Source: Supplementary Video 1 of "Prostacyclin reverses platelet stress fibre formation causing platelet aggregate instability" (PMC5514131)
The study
The authors use human donor blood and isolated platelets on fibrinogen-coated surfaces, under flow or static, and test what PGI2 and cAMP/PKA signalling do to platelets that have already adhered and been activated, including their actin cytoskeleton.

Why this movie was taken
It shows the first, untreated stage of the flow assay, before any later perfusion with buffer or PGI2. Whole blood stained with the fluorescent dye DiOC6 (10 µM) is flowed for 2 min at an arterial shear rate of 1000 per second, at 37 °C, through a biochip channel coated with fibrinogen (300 µg/ml) and blocked with BSA. No drug is present. Single greyscale panel; bright signal is DiOC6, a general dye that labels blood cells including platelets and is not an activation marker. The yellow clock runs from 0 to 1 min 50 s; there are about 269 distinct frames, so about 0.4 s apart. No scale bar; flow direction is not stated.

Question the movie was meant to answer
What do the stained blood cells do at the fibrinogen-coated surface during flow, and how does the fluorescent signal on the surface change over time, and where?

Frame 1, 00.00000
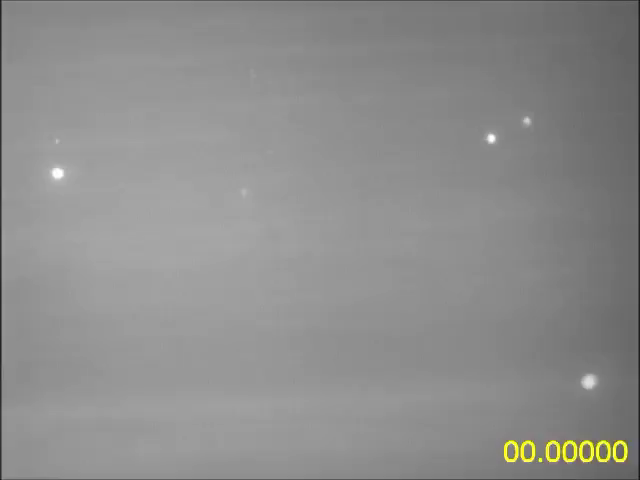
Platelets in this channel meet a wall that resembles a fibrinogen-covered injury. In flowing blood, red cells crowd the centre and push platelets toward the wall, where the integrin αIIbβ3 can bind immobilised fibrinogen even before full activation. Binding then signals inward through Src-family kinases and Syk. Released ADP and thromboxane reinforce this, so the actin cytoskeleton reorganises, the platelet spreads, and αIIbβ3 shifts to high affinity and can hold further platelets through soluble fibrinogen. At 1000 per second, bonds must form fast and resist drag. With no PGI2 added, the cAMP/PKA brake should be near its basal level, so this run tests how readily untreated platelets accumulate, and whether they settle singly or build on one another.

At time zero the surface is almost bare: only a handful of DiOC6-stained cells stand out, widely separated and with no aggregates. Their compact, unstreaked outlines suggest they are held or moving slowly, though one frame cannot prove adhesion. The smaller spots are probably platelets; the largest could be leukocytes, which also take up the dye, or defocused cells. The diffuse, faintly streaked haze is probably stained blood passing above the wall, so flow likely runs along the streaks.

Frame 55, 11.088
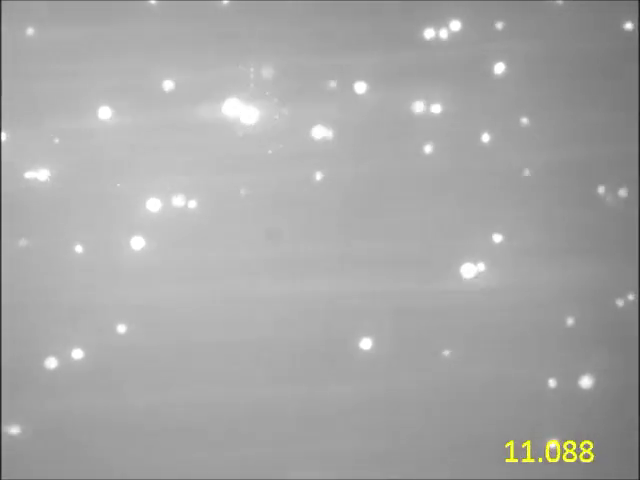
Platelets are now being captured quickly and mostly one by one: the stained cells on the wall rise from a handful to around forty-five in 11 seconds. Most cells present at the start are still near their original positions, which supports adhesion. Many of those already held keep creeping slowly, by roughly a twentieth of a cell diameter per second, and newcomers creep faster before slowing, nearly all in one shared direction along the streaks. This suggests flow runs that way, and that drag moves each cell until enough αIIbβ3–fibrinogen bonds form to arrest it. Other cells disappear within seconds, so early contacts remain reversible.

Almost half the newcomers that hold do so within a couple of cell diameters of a settled cell, against about one in eight expected if they landed anywhere along the same flow line. An arrested platelet may catch the next through soluble fibrinogen or slow the blood locally, though a patchy coating could also focus them. Held cells show no steady brightening or growth, so thrombus build-up is not yet evident. The very bright doublet is not a unit that landed together: one large cell has been held for over a second, and the other has only just reached it.

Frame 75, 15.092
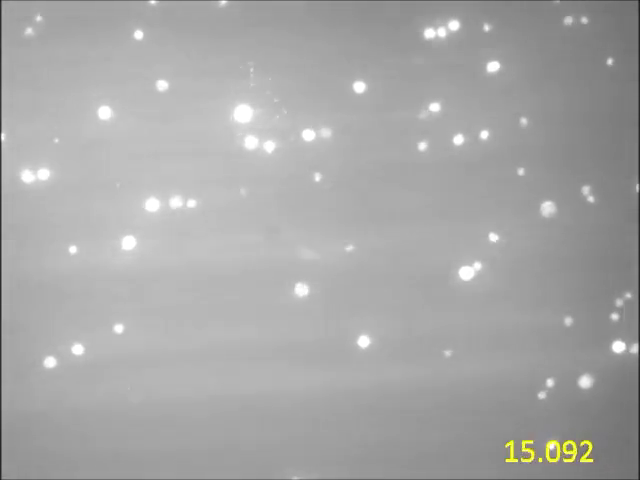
Capture continues to outpace loss, with around fifty-five stained cells now on the wall against about forty-five four seconds ago. The newcomers show how arrest happens: they drift along the presumed flow direction, slow and then hold or creep, as expected if short-lived bonds give way to more numerous αIIbβ3–fibrinogen bonds. One large, mottled cell slows sharply this way but is still inching downstream. It is probably a leukocyte, which could bind fibrinogen through Mac-1, although defocus could also enlarge it.

Not every contact lasts. The second cell of the bright doublet is gone by the next frame, about 0.15 s later, while its held partner stays, so this was a passing touch rather than a clump breaking up. A bright cluster then sweeps across a settled triplet without adding to it or dislodging it. These platelets withstand drag but are not yet capturing everything that touches them. New pairs continue to form, yet persistent cells do not clearly brighten, so the gain still comes from new attachment rather than thrombus growth.

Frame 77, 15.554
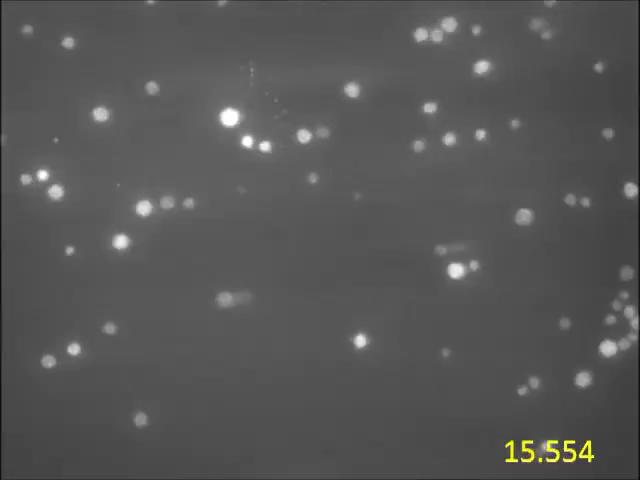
Platelets appear to jump downstream together, but this step mostly marks a break in the recording, because the frame between these two shows many cells twice, at an old and a new position. The cells' displacements, typically a third of a cell diameter and about a full diameter for the largest, are far greater than the slow creep of the preceding seconds allows in half a second. At that earlier creep rate several unrecorded seconds would be needed. The tiny specks fixed to the wall stay put, so the field has not drifted, and the unequal shifts fit drag rolling or peeling cells along as rear bonds break and front bonds form.

The large mottled cell has moved by more than its own width, and another bright cell has left its site; a smeared cell downstream may be the same one, released. There are roughly ten more cells, several of them grouped near the upstream edge and one beside a settled pair, but these too may have landed during the gap. Cells and haze are dimmed together, which points to an exposure or lighting change rather than lost dye or activation.

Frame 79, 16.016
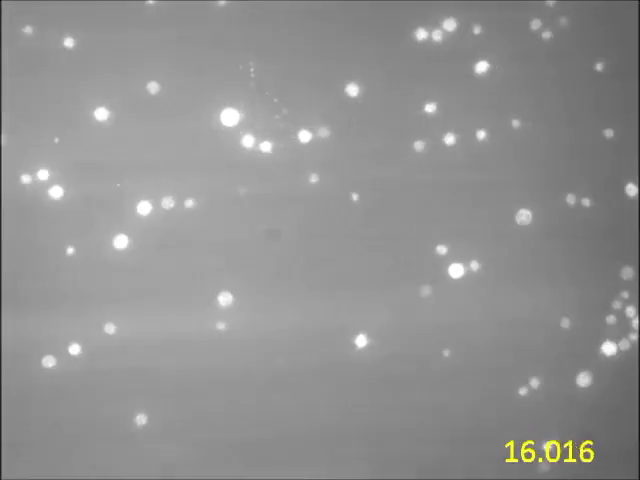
Platelets in this half second are gripping the wall rather than travelling: nearly every cell holds its site, and the slow creep seen before the break is no longer measurable. The bonds may have multiplied and the cells begun to spread during the missing time, or the drag may be lower now; the movie does not separate these.

Arrest itself is quick. Two cells that were smeared, one isolated and one beside the bright pair, are compact by 15.708 and stay put to 16.016, at the end of their smears that lies downstream. They probably stopped as several αIIbβ3–fibrinogen bonds formed almost together. The isolated one may be the bright cell missing from its earlier site; if so, it was recaptured downstream. The large mottled cell is also holding.

Three or four faint cells have newly appeared, some close to settled cells, but their attachment is untested. Cells and haze brightened together, reversing the dimming, so this reports illumination or exposure, not activation or thrombus growth.

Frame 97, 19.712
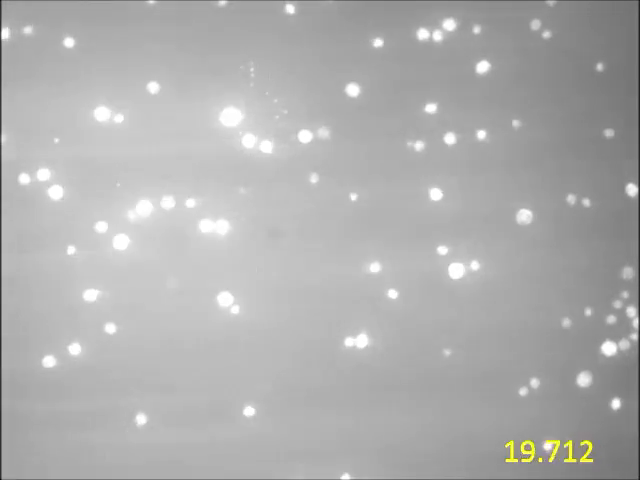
Untreated platelets are still accumulating on the fibrinogen: nearly all settled cells resist the drag and four or so faint contacts are lost, while nearly twenty are gained, raising the count from about 65 to about 80. The large mottled cell has now held throughout.

Several newcomers creep downstream in steps that shorten before they hold, as expected if αIIbβ3–fibrinogen bonds accumulate until they balance drag. Many end beside a settled cell. One body settles against the downstream side of a held cell within about a second and stays, making a lasting pair. Another nears a bright cell from upstream, and within half a second a similar cell lies against the downstream side of that cell, which keeps its place; the newcomer probably slid past it, and by the end it is already edging away. Slower flow in a held cell's wake or weak platelet–platelet bonds could favour such stops, but with so few cases chance landing remains possible.

Neighbours do not guarantee capture: of two cells flanking one held cell, only one stays. The late brightening includes the haze, so it reports illumination, not activation or thrombus growth.

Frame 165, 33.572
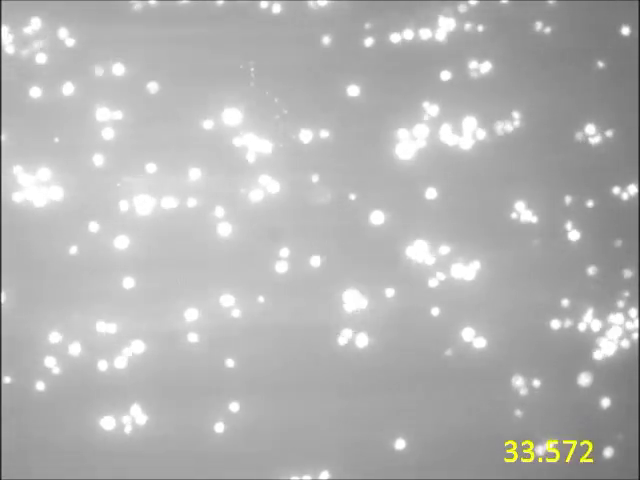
Platelet accumulation is shifting from single captures to cluster growth. The stained cells rise from about 80 to roughly 180 (overlap prevents an exact count), stained coverage of the wall nearly triples, and many newcomers join occupied sites although bare fibrinogen remains. About four in five new cells that hold do so within a couple of cell diameters of another, against about half expected along the same flow lines by chance. One settled trio becomes a cluster stepwise, and a pair near the largest bright cell gains partners that stay. Isolated cells nearby keep their size, so general brightening does not explain the clusters.

Adherent platelets probably now present high-affinity αIIbβ3 that captures others through soluble fibrinogen, helped by released ADP and thromboxane, and perhaps von Willebrand factor. Sheltered flow could also contribute. One multicellular patch appears within about two seconds, after 31.4, so some clumps may arrive preformed.

Bonds still fail: one side of a bright pair empties, and a body touching the largest cell is gone within seconds. The large mottled cell becomes unrecognisable among newcomers, either lost or covered. Saturated signal cannot reveal cluster height.

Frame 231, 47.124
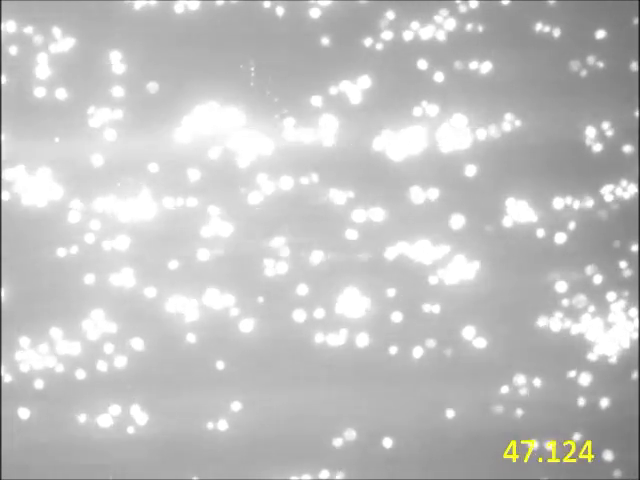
Platelet–platelet capture now appears to drive much of the accumulation, and several clusters are becoming small aggregates. The bright cell and the group beside it each gain partners from 37 s and become two neighbouring aggregates. At about 44 s material fills the space between them and they look like one mass, but the gap is open again within seconds, so this link did not hold; each then remains extended mainly along the flow axis. Stained coverage has roughly doubled, while bare fibrinogen and many unchanged single cells remain, so blur from saturation cannot explain this selective growth.

Adherent platelets are probably activating and releasing ADP and thromboxane, recruiting passing platelets through fibrinogen or von Willebrand factor bridges. Larger clusters also intercept more cells and shelter them from drag, a feedback that needs no extra activation.

Growth is still reversible. One compact cluster loses part of its body by 36 s, then rebuilds into a larger mass between about 43 and 45 s; a settled trio gains cells by 38 s but loses them by 40 s. Two neighbouring clusters fill in abruptly after 45 s, so preformed clumps may contribute. New singles and pairs also keep landing. DiOC6 cannot show activation or aggregate height.

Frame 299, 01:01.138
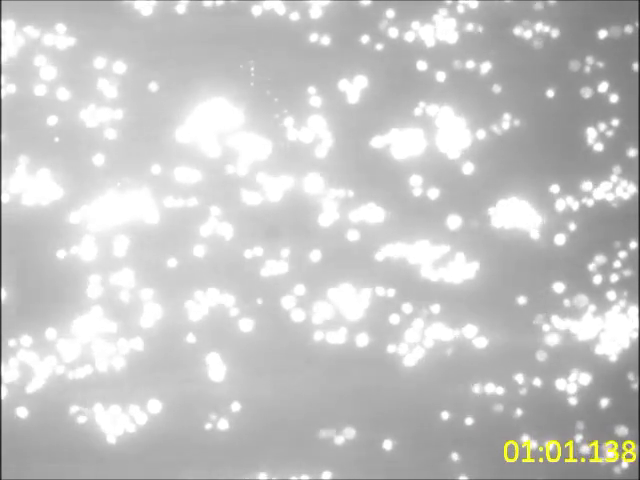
Aggregation now spreads to sites that were loose groups of single platelets, while older clusters change unevenly. Between 52 and 61 s, scattered cells between a settled pair and its neighbours gain partners and join into a patch, mostly in the last two seconds. Another group of about five fills in by 59 s. Isolated cells close by keep their size, so this is local recruitment, probably αIIbβ3–fibrinogen bridging reinforced by ADP and thromboxane.

Growth comes in steps and can reverse: one compact cluster catches a clump at 49 s, loses much of it by 52 s, holds until 56 s, then enlarges into a firm mass by 61 s. A bar of cells beside the largest aggregate instead opens into separate cells, suggesting that drag still breaks weak platelet–platelet bonds. Some clusters now widen across the flow, so my emphasis on growth along it was too narrow. Others barely expand; shedding may balance capture there, or they may be thickening unseen within the saturated signal.

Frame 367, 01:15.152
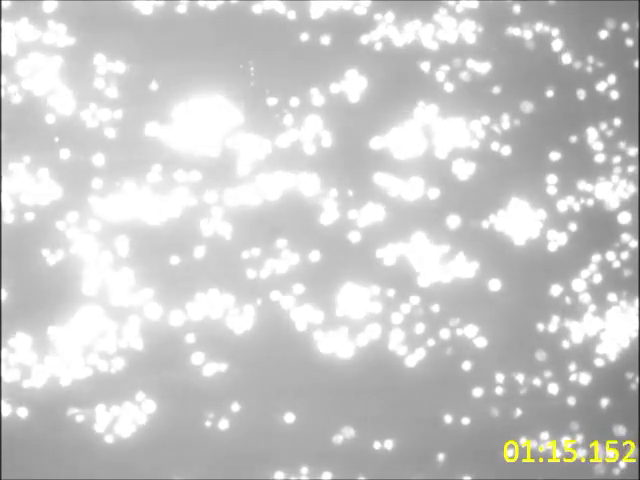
Neighbouring aggregates are now bridging into larger structures, so platelets increasingly join thrombus to thrombus as well as cell to cell. Separate groups near the centre of the surface fuse into a bar along the flow axis by about 66 to 68 s, two large aggregates close most of the gap between them, and loose groups elsewhere link into an irregular network. These bridges persist after a transient general brightening fades, so glare alone does not explain them.

Captured platelets probably supply αIIbβ3–fibrinogen bridges while aggregates slow local flow and concentrate ADP and thromboxane in the gaps. One compact aggregate gains cells at its edge by 66 s, then becomes rounder by 70 s, through infilling, rearrangement or perhaps actin-driven tightening.

The scattered cells that joined into a patch by 61 s open into singles again by 68 s, so that patch was not consolidated. One elongated aggregate retreats at one end while extending at the other, suggesting sliding or loss plus capture. New singles still land, while one isolated cell stays without growing.

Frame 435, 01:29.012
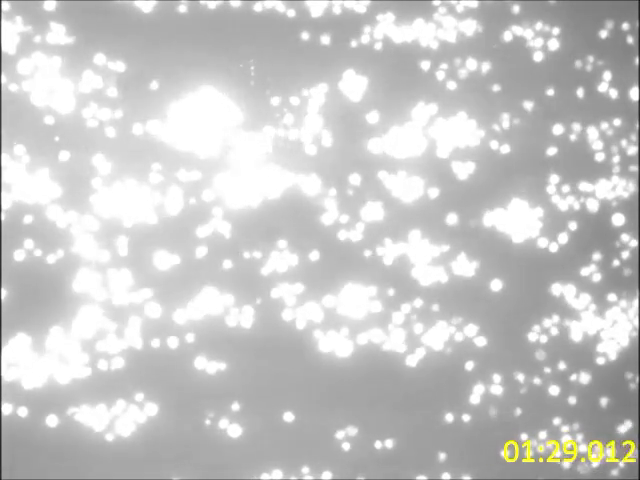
Fewer platelets are now reaching the surface, and the deposit grows more slowly while its bridges are tested. Brief passages of bright cells over bare wall fall to less than half their rate of a few seconds before this interval, although newly covered area still exceeds lost area by about two-fold or more. The movie does not show why: platelets in the passing blood may be running down, or flow may be slower. The central bar thickens and, by 82 s, comes up against the small mass beside the largest aggregate; the contact is still visible at 89 s, though glare hides how broad it is. αIIbβ3–fibrinogen bridges, reinforced by ADP and thromboxane, probably hold it.

Some other links fail. An irregular aggregate splits into two lobes by 78 s and stays split at matched brightness, so this is a real separation. Gaps that open elsewhere between large aggregates coincide with a dimmer spell at about 77 to 80 s, so some may only have been unmasked. Drag probably breaks sparse bonds, although platelet contraction could also open gaps.

A clump appears beside a single cell by 87 s and is smaller by 89 s, consistent with arrival of a preformed clump and partial shedding. A loose group near the centre meanwhile becomes compact, yet isolated cells and bare fibrinogen remain.

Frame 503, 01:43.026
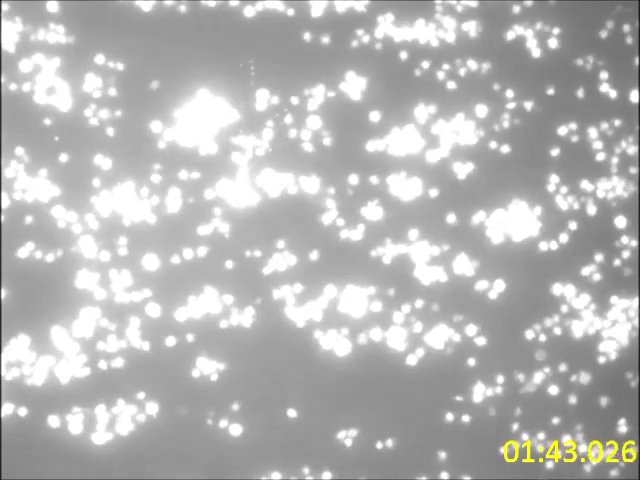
The platelet deposit is falling quiet because both capture and loss decline, not because brisk gains and losses cancel. Bright cells passing over bare wall drop to roughly a tenth to a sixth of their earlier rate, newly covered area falls to a fraction of what it was, and lost area falls too while remaining smaller than the gain. The streaks of haze still shift, so fluid appears to be moving; a dwindling supply of platelets near the wall or slower flow could explain the quiet.

The few events are local. Between 91 and 94 s one central aggregate loses a lobe, leaving a single cell where the lobe had been, and its remaining core stays compact to 103 s. Its larger neighbour loosens by 96 s, then gains a lobe in the last two seconds. A long-isolated cell acquires one partner by about 95 s and another body by 97.5 s, and this small group stays, so the surface can still capture platelets.

Cores probably survive because many αIIbβ3–fibrinogen bonds share the load, whereas sparsely bonded edges yield to drag. Contraction could also compact the cores. Haze and glare fade steadily, and held single cells appear to shrink by about the same proportion as the whole deposit, so the smaller outlines are not evidence of net loss. Only a thin, irregular chain now visibly spans the gap beside the largest aggregate.

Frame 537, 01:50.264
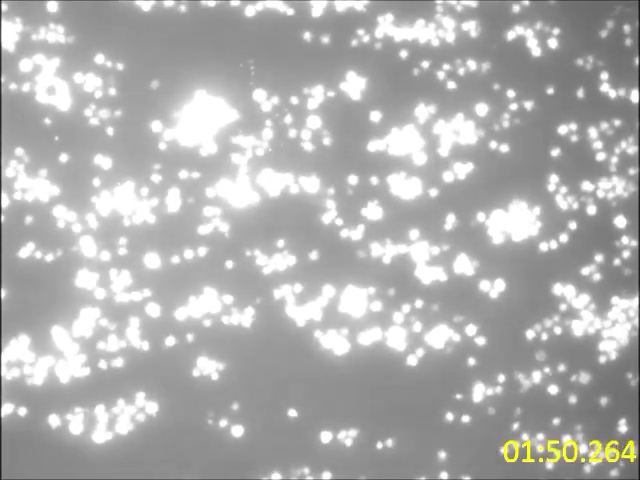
Platelets are now almost static, because hardly any new cells arrive and hardly any leave. Only an occasional cell passes over the bare wall, and newly covered and lost areas are both about a tenth or less of what they were a minute earlier. The largest aggregates keep their outlines apart from further dimming, which shrinks single cells too. Without a supply of passing platelets, this stability cannot be read as balanced turnover, nor does it show that the thrombi have matured. Streaks still move above the wall, so flow has probably not stopped altogether.

A few edges do change. A lobe leaves one aggregate near the centre by 104 s, and a similar body then lies against the neighbouring aggregate and stays, so the lobe may have been recaptured, or a different cell may have landed. Small captures also occur: a cell joins a little cluster by 104 s, another lands beside a trio by about 107 s, and the gap between two single cells fills by 108 s; all three additions hold to the end. Near an isolated cell, small bodies come and go before it becomes a doublet. αIIbβ3–fibrinogen bridges probably secure these newcomers.

Without added PGI2, the stage therefore ends with a mixed deposit of single cells, loose groups and aggregates, and bare fibrinogen remains. DiOC6 shows where cells are retained, but not their activation or cAMP state.

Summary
Platelets in flowing blood bind immobilised fibrinogen through αIIbβ3. In other work, activated platelets then hold one another through soluble fibrinogen bridges (PMC1868016), and ADP, thromboxane, Src and Syk help stabilise thrombi on collagen (PMC8745592). Here, untreated blood passes through three overlapping stages. From 0 to about 20 s, DiOC6-stained cells, probably mostly platelets, land largely singly and rise from a handful to about 80; many creep downstream before holding, more often beside settled cells than chance predicts. By 33.6 s roughly 180 are present and most newcomers join occupied sites. Between about 37 and 75 s clusters grow stepwise and some link, although some links last only seconds. From about 74 s fewer cells pass the wall, and by 103–110 s both capture and loss have nearly ceased. The final stability therefore reflects few arrivals as well as firm attachment, not demonstrated turnover balance. DiOC6 shows neither bonds, activation nor cAMP.

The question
The stained cells attach to fibrinogen, resist flow and progressively aggregate, with repeated local loss. Signal begins as scattered spots (0 s), becomes many single cells (15.6 s), then clusters (33.6 s), and forms large patches and chains by 75.2 s. Apparent coverage rises from about 7% at 33.6 s to 14% at 47 s and about 26% by 75 s. Signal concentrates at occupied sites, especially in the presumed downstream half, while bare fibrinogen remains to 110.3 s. Late outlines shrink, but held single cells shrink by about as much, so this is mainly dimming rather than loss.

The movie answers clearly that cells accumulate and where. It answers only partly how much, because exposure changes, saturation hides height, DiOC6 is not platelet-specific, and a join near 15.4 s hides unrecorded time, perhaps several seconds. It cannot test PGI2.

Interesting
First, capture and loss die down together after about 74 s, while streaks above the wall still move. Depletion of near-wall platelets or slower flow could explain this. Confidence is high that arrivals fall, low for the cause. Tracer beads and platelet counts in the outflow would separate the two, and would show whether a later stage starts from a resting or a growing deposit.

Second, a small cell in the presumed downstream half, or a replacement at its site, remains isolated at 15.6, 33.6, 75.2 and 110.3 s, while a bright cell nearby is joined by the largest aggregate. Firm adhesion may not suffice for recruitment. Confidence is moderate; cell identity is uncertain. Calcium imaging with CD41, CD45 and P-selectin labels could separate platelet subtypes from other cells.

Third, the presumed upstream side keeps many small, separate cells, while the largest masses lie farther downstream. ADP and thromboxane carried by flow could explain this, as could uneven coating; the upstream side is also dimmer from the start, which makes cells there look smaller. Confidence is low. In other work fibrinogen supports more numerous but smaller thrombi than collagen (PMC13365112). Reversing flow, blocking P2Y12 and thromboxane synthesis, and mapping the fibrinogen would test it.

